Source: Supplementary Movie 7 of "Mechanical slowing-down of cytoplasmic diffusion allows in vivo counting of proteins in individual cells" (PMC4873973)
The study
The authors build MACS (microfluidics-assisted cell screening), a PDMS chip in which a flexible membrane above a flow channel is pushed by air pressure towards a glass coverslip. Cells come from liquid culture, flow under the membrane and are imaged there. The pressure on the valve and the pressure driving the flow are switched separately, giving open, half-open and closed valve states. Most of the work uses E. coli.

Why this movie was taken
It shows Saccharomyces cerevisiae (budding yeast) in MACS. It is a single grayscale panel, with bright cells on a dark background as in fluorescence imaging; the strain, fluorescent label and valve pressures are not given. The caption says real time and 250× effective magnification. The paper gives 64 nm per pixel for its 250× set-up, but the cells look small for yeast at that scale, so sizes are uncertain. No clock, scale bar or valve-state label is visible in the frames supplied.

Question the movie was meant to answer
How do budding yeast cells behave in this device, and does their position, movement or appearance change over time?

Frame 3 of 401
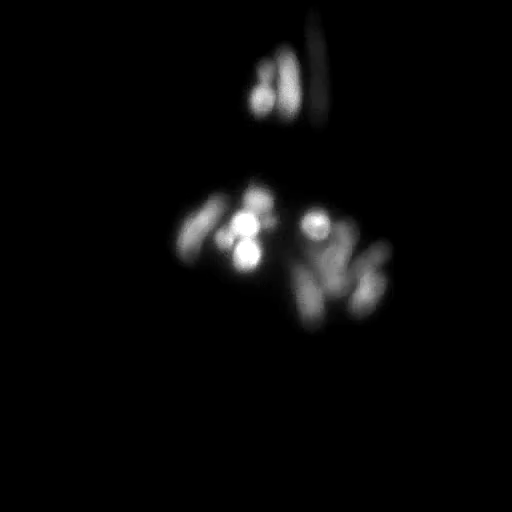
These are budding yeast, walled, non-motile cells that divide by growing a bud from the mother's surface, so mother and daughter stay attached until the septum between them is digested. Yeast have no flagella, and growth takes tens of minutes to hours, so any displacement within a real-time movie should come from fluid, membrane contact or Brownian motion. In MACS the membrane can leave cells free in the flow or press them against the coverslip; the test is whether these thick, clumping cells can be held still, and whether they look altered when they are.

Now the population seems only partly immobilised. Several cells are round and compact, including two very bright neighbours in the central cluster, and smaller attached bodies there and in the upper group fit buds, though overlapping cells could look similar. Others appear as smooth elongated streaks, the faintest and longest beside the upper group. These are probably cells that moved during the exposure, spreading their fluorescence along their path, rather than elongated cells. Their differing tilts suggest motion that is not one uniform stream, but a single frame cannot prove this. Brightness differences may reflect label content, focus or motion, so they cannot yet be read as expression.

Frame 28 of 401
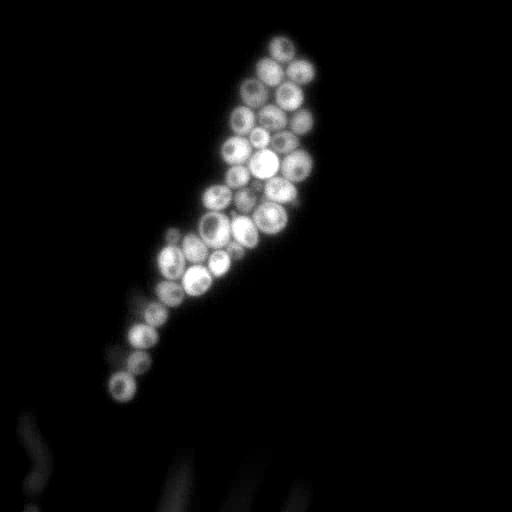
The yeast have gone from being carried through to being held, and their raft was built here rather than delivered whole. Most of the first cells passed on within a few frames, so my "partly immobilised" was too generous for them. One very bright cell with a small companion, present from frame 4, stayed nearly still, and later groups streaked in and stopped against and around it. By frame 14 these separate groups had closed into one raft of about thirty cells. Its upper cells then settled back against the main body, more and more slowly, and from about frame 24 all cells kept their places. Membrane pressure is the probable cause, though adhesion or jamming could contribute. The faint streaks at the lower edge appear only in this frame, after many frames without moving cells, so flow is probably resuming nearby while the raft still holds.

Held cells are round to oval, which supports motion blur for the streaks. Dark round areas inside many are probably vacuoles excluding a cytosolic label. Neighbours in similar focus still differ in brightness, so label content probably varies between cells. Small cells touching larger ones could be buds, but contact alone cannot prove it. Nothing here suggests growth.

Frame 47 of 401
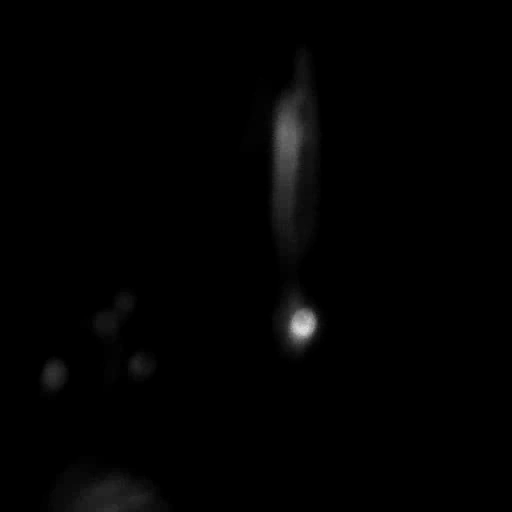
The yeast's hold on this spot proved reversible: the whole raft disappeared between frame 28 and the next, the field stayed empty for eighteen frames, and now a few different cells are arriving. Cells cannot leave by themselves or die and fade together within one frame, so fluid most likely carried them off once the membrane lifted. The same one-step loss follows the state labelled "closed" in the study's E. coli demonstration movie, although here the valve state and the departure itself are not visible. The clean loss weakens my suggestion that adhesion helped hold them; any contact with the glass or with neighbours was too weak to resist the flow.

The newcomers are not uniformly held. One bright cell is compact, while the long, soft streak next to it along the channel is probably one or more cells swept through during the exposure. The dim, round cells to the side moved little, and the broad glow below them is probably cells out of focus, as expected if the gap is deeper than one cell. Vacuoles are no longer distinct, so dimness here says little about label content.

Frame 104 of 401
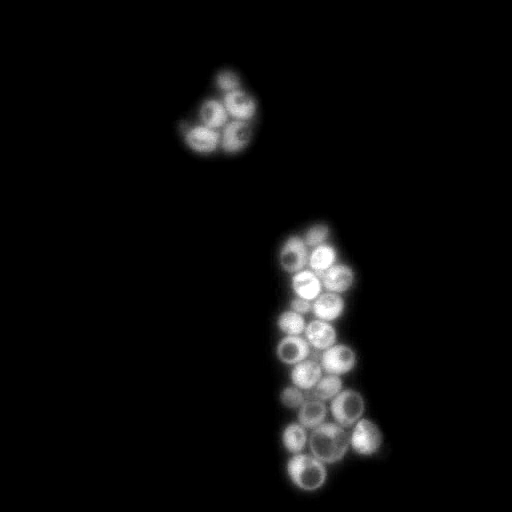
The yeast have been gathered and held again, this time in stages: single cells and pairs first, then a dense batch, then an abrupt packing. The bright cell that stopped first stayed put while later arrivals still streaked in from upstream, so the grip took slow or touching cells before it took all of them. Slowly creeping cells drifted with the flow until about frame 88. Then the groups reversed, slid back about three cell widths and closed within four frames into a column about two cells wide, nearly static since except for a cell on its lower flank still settling. A smaller group of about five cells was held apart from it.

The reversal means that flow pushing cells up behind stalled ones did not form the column. Liquid displaced as the membrane closed probably did, as the caption of the study's E. coli movie describes for flow stopping; cell-to-cell stickiness may help.

Most cells now lie in one focal plane with sharp vacuoles, as expected under a lowered membrane. Vacuole size varies between neighbours. The brightest pair apparently stayed together and bright throughout the rearrangement, supporting real differences in label content and perhaps a mother–daughter link. No cell visibly grows, bursts or loses its signal.

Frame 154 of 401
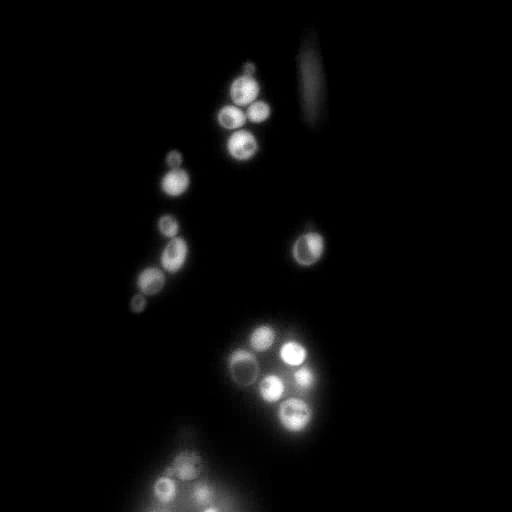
The yeast have been released, cleared and caught again, a second complete turnover that fits repeated lifting and lowering of the membrane. The column vanished between frame 104 and the next, and the field stood empty until about frame 139, when new cells streaked in. A bright four-cell cluster and a loose chain were already compact while most cells near them were still smeared by motion; most of those then passed on, and one faint streak remains.

The caught cells were slowed, not locked, and they moved in different ways. The cluster jumped about one cell width sideways, toward the chain, in a single step while a dense batch was passing, then stood almost still. The chain crept continuously, partly along the flow and partly toward the cluster, keeping its arrangement. The cluster's jump crosses the streaks' direction, so passing cells or liquid diverted around them probably shoved it; the membrane's curvature may also herd cells.

One bright cell and its small companion travelled together, better evidence for a mother and bud than contact alone. A previously blurred cell now shows a large vacuole, so it probably slowed or came into focus rather than changing internally.

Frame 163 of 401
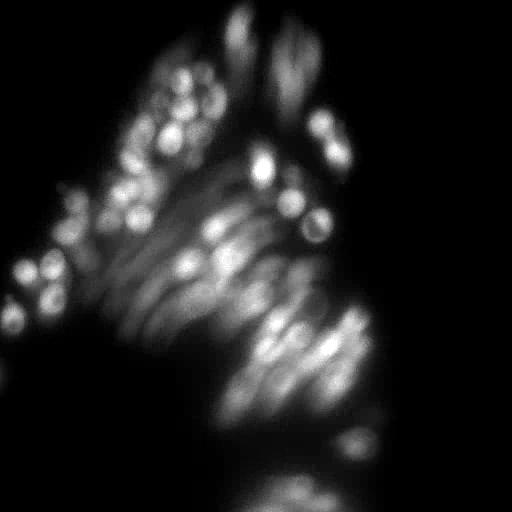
The yeast's patchy hold has given way to a crowd of roughly fifty cells caught in mid-movement. Until frame 161 the six-cell cluster and the lone cell with a large vacuole kept their places while neighbours came and went, so "slowed, not locked" was true only of some cells. Grip probably varies with cell size and local gap height. The four-cell chain, still in order, meanwhile drifted along the channel and gathered newcomers. A bright cell and its small companion settled against it, more evidence that slow cells collect passing ones.

At frame 162 a dense batch arrived while the cluster's four bright members were still sharp and in place. By now they are no longer identifiable among the streaks, but a cell with the same vacuole pattern as the lone one sits about one cell diameter from its former place. The crowd shears rather than moving as one body: cells on one flank stay compact while central cells smear into oblique, curved streaks. Bright spots within some streaks suggest brief pauses during the exposure. Because the batch came before the cluster moved and the field did not empty, the batch more probably dislodged weakly held cells than a full lift of the membrane.

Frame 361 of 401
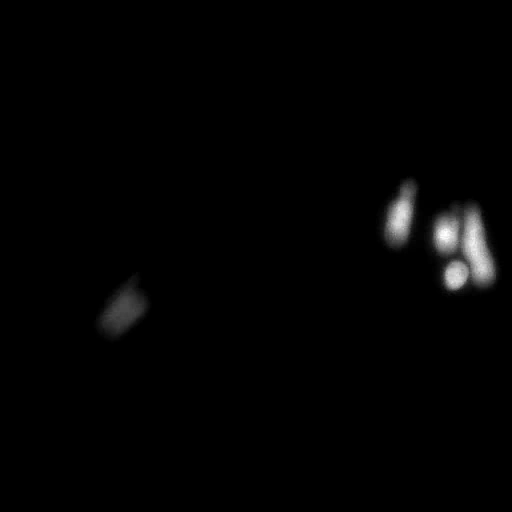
The yeast went through three more rounds of packing, hold and release before the few cells now in view arrived. The shearing crowd was sorted within about ten frames into one raft of roughly forty cells, held to frame 183 and lost by the next. New arrivals then surged together into a raft of about a dozen, which stayed almost motionless in frames 246–259 and vanished by 260. A raft of about twenty followed and was swept off at frames 336–337; one large, dim, granular cell outlasted it by a frame. With the two earlier losses, clearances come 76–79 frames apart. Such regularity points to a scheduled valve rather than chance jamming or loss of adhesion.

In the forty-cell raft, vacuole outlines faded and cells seemed to shrink apart while their centres hardly moved, probably because the focal plane shifted under changing pressure rather than because cells shrank.

The present cells feel different drag and grip: one is round and nearly still, while the cell touching it is smeared over two or more cell diameters. Contact or height in the gap probably sets these speeds cell by cell. The streaks fan apart, which fits spreading flow beneath a curved membrane. The dim, distant smear is probably a defocused moving cell, not a dying one.

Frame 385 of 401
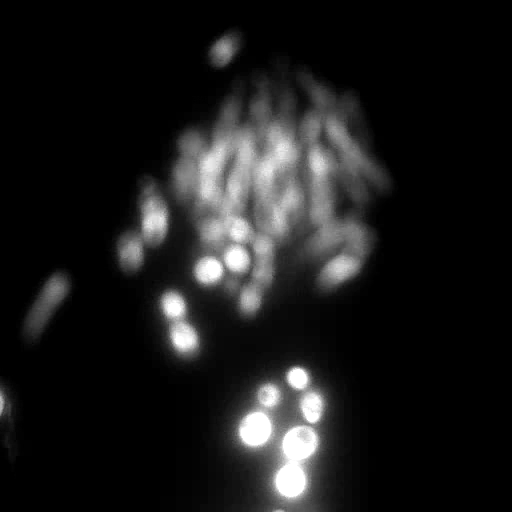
The largest yeast now act as anchors while smaller or looser cells are carried around them, so grip probably depends on cell size. The first arrivals drifted off, and then a very bright six-cell cluster settled by about frame 371. Its big round members were already sharp while its small ones were still smeared, and the group then held. A raft of a dozen or so cells packed briefly beside it but was carried away within about five frames. A lowered membrane would touch the tallest cells first, although cell size and brightness coincide here and saturation could hide slight blur.

A weaker chain formed downstream of the cluster and held briefly. When a dense batch streaked in, the chain lost its arrangement, while the six-cell cluster only leaned, its small upper cells shifting by about half their own width and its big ones far less. Cells can therefore be exchanged while their neighbours stay, unlike the earlier clearances, which emptied the field at one stroke.

Several round cells carry a small, narrow-necked companion, which makes true buds much more convincing; none visibly enlarges. The cluster's brightness survives holding and crowding, so pressing causes no visible loss of label.

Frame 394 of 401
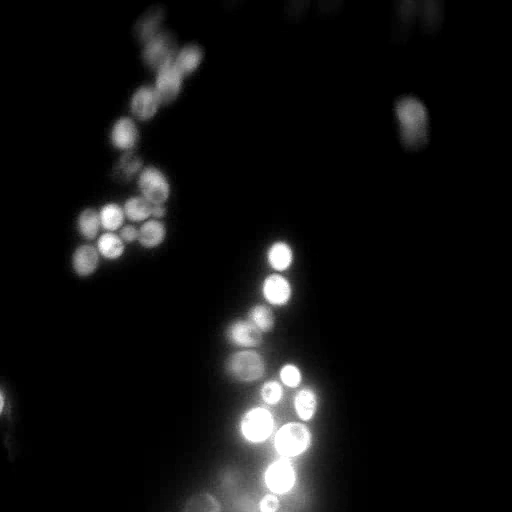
The yeast went through another hold-and-replace cycle around the six-cell cluster, and this time size alone cannot explain which cells kept their grip. The dense batch passed, leaving a chain, a bright pair and a few side cells that stayed sharp, vacuoles distinct, with only slight creep. A new batch then streaked in: the chain vanished, including its largest, oval cell, while the pair, no bigger than its neighbours, shifted only about half a cell width. Grip therefore probably also depends on local gap height, greater near the cluster, or on shelter and support from the cluster itself, so my earlier emphasis on size was too strong.

Three cells now fill the space between pair and cluster, suggesting that anchored yeast catch arrivals. A separate raft is compact at one end while its other end is still blurred, so capture is spreading cell by cell. The cluster tightened by up to a third of a cell width. A nub on one held cell, probably an early bud, did not visibly grow, as expected over so short a time.

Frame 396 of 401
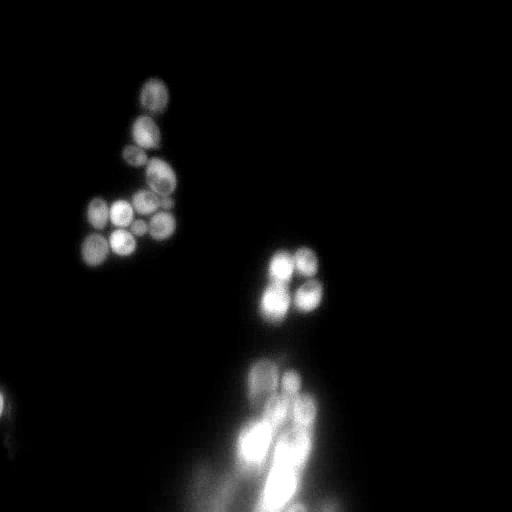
The yeast's strongest anchor is giving way: the six-cell cluster that withstood two dense batches moves abruptly, after barely shifting one frame earlier. Its cells smear along the channel, the biggest included, and they go back against the direction in which cells had been streaming in, while smaller cells in the neighbouring raft stay sharp. Earlier packings began with the same backward surge, at frames 89, 168, 244 and 321, and ended in held rafts, whereas true clearances emptied the field within a frame or two. The valve is therefore probably closing, and displaced liquid is pushing the cluster aside; the membrane lifting is less likely. Cell size did not protect the cluster, so its grip under the half-lowered membrane was temporary.

The bright pair is just beginning to slip the same way. Two cells now flank it, and two of the three cells behind it are gone from their places, so these were probably squeezed alongside.

The last streaks left the raft's far end, but one formerly blurred small cell within its tail came to rest, so capture spread a little. The raft crept sideways as nearly one body, its small bud-like companions keeping their places. The cluster's softer vacuoles and duller small cells reflect movement or defocus, not label loss.

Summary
Budding yeast cannot swim and grow far too slowly to move themselves in a real-time movie, so flow, membrane contact and neighbouring cells decide where they go. The timing is known only by frame number. The yeast repeat one cycle. Cells first streak in and creep along the channel, some pausing in small clusters while dense batches pass. They then surge back a few cell widths, pack into compact rafts and lie almost still. Within one or two frames the field is then emptied, and it stays empty for about 18–38 frames. Rafts were held up to frames 28, 104, 183, 259 and 335, so clearances came every 76–79 frames. Near the end, a bright six-cell cluster held from about frame 371 while batches passed, then was pushed out at frames 396–397, as two small groups packed and held to the last frame. During streaming, grip is local and probably depends on gap height, cell size and support from neighbours. The regular timing makes a scheduled valve the likely but unseen driver. No growth, bursting or label loss was visible.

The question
The movie answers the question largely for position and movement: yeast arrive, pause, pack, hold still and leave together, again and again. Holding is uneven while cells stream (frames 163, 385) but nearly complete once they have packed (frames 24–27, 94–103, 247–258). The sequence matches the half-open, closed and open states labelled in the study's E. coli movie, including the brief displacement as flow stops, although no valve state is labelled here. Held cells become round and sharp, with vacuole-like dark areas visible, whereas moving cells streak and lose this detail. Appearance can also change in still cells: at frames 172–183 vacuole outlines faded and cells seemed to draw apart with their centres nearly fixed, most likely a focus shift. The movie is too short to test growth or viability, and each cycle replaces the cells.

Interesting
First, very bright cells often sit together, as in the six-cell cluster at frame 385. They could be unseparated relatives sharing high label content, or unrelated cells that stuck together. I am fairly sure brightness differs, but unsure about kinship. Septum staining, gentle sonication and lineage imaging would test this.

Second, vacuole-like areas vary in size between held neighbours, and one cell at frame 163 has an especially large one. Age, cell-cycle stage or nutrient state could explain this; pressing is possible, but focus shifts during holding could hide or mimic its effect. Confidence is moderate for the variation, low for the cause. A vacuole-membrane dye and focal stacks of the same cells at known pressures would separate these.

Third, small companions stay with larger cells as rafts shift, so mother–bud pairs and clumps may be caught as units, biasing which yeast get imaged. Confidence is moderate for the pairs, low for the bias. Comparing size and budding fraction before and after capture, with gap height measured by dye, would test it.

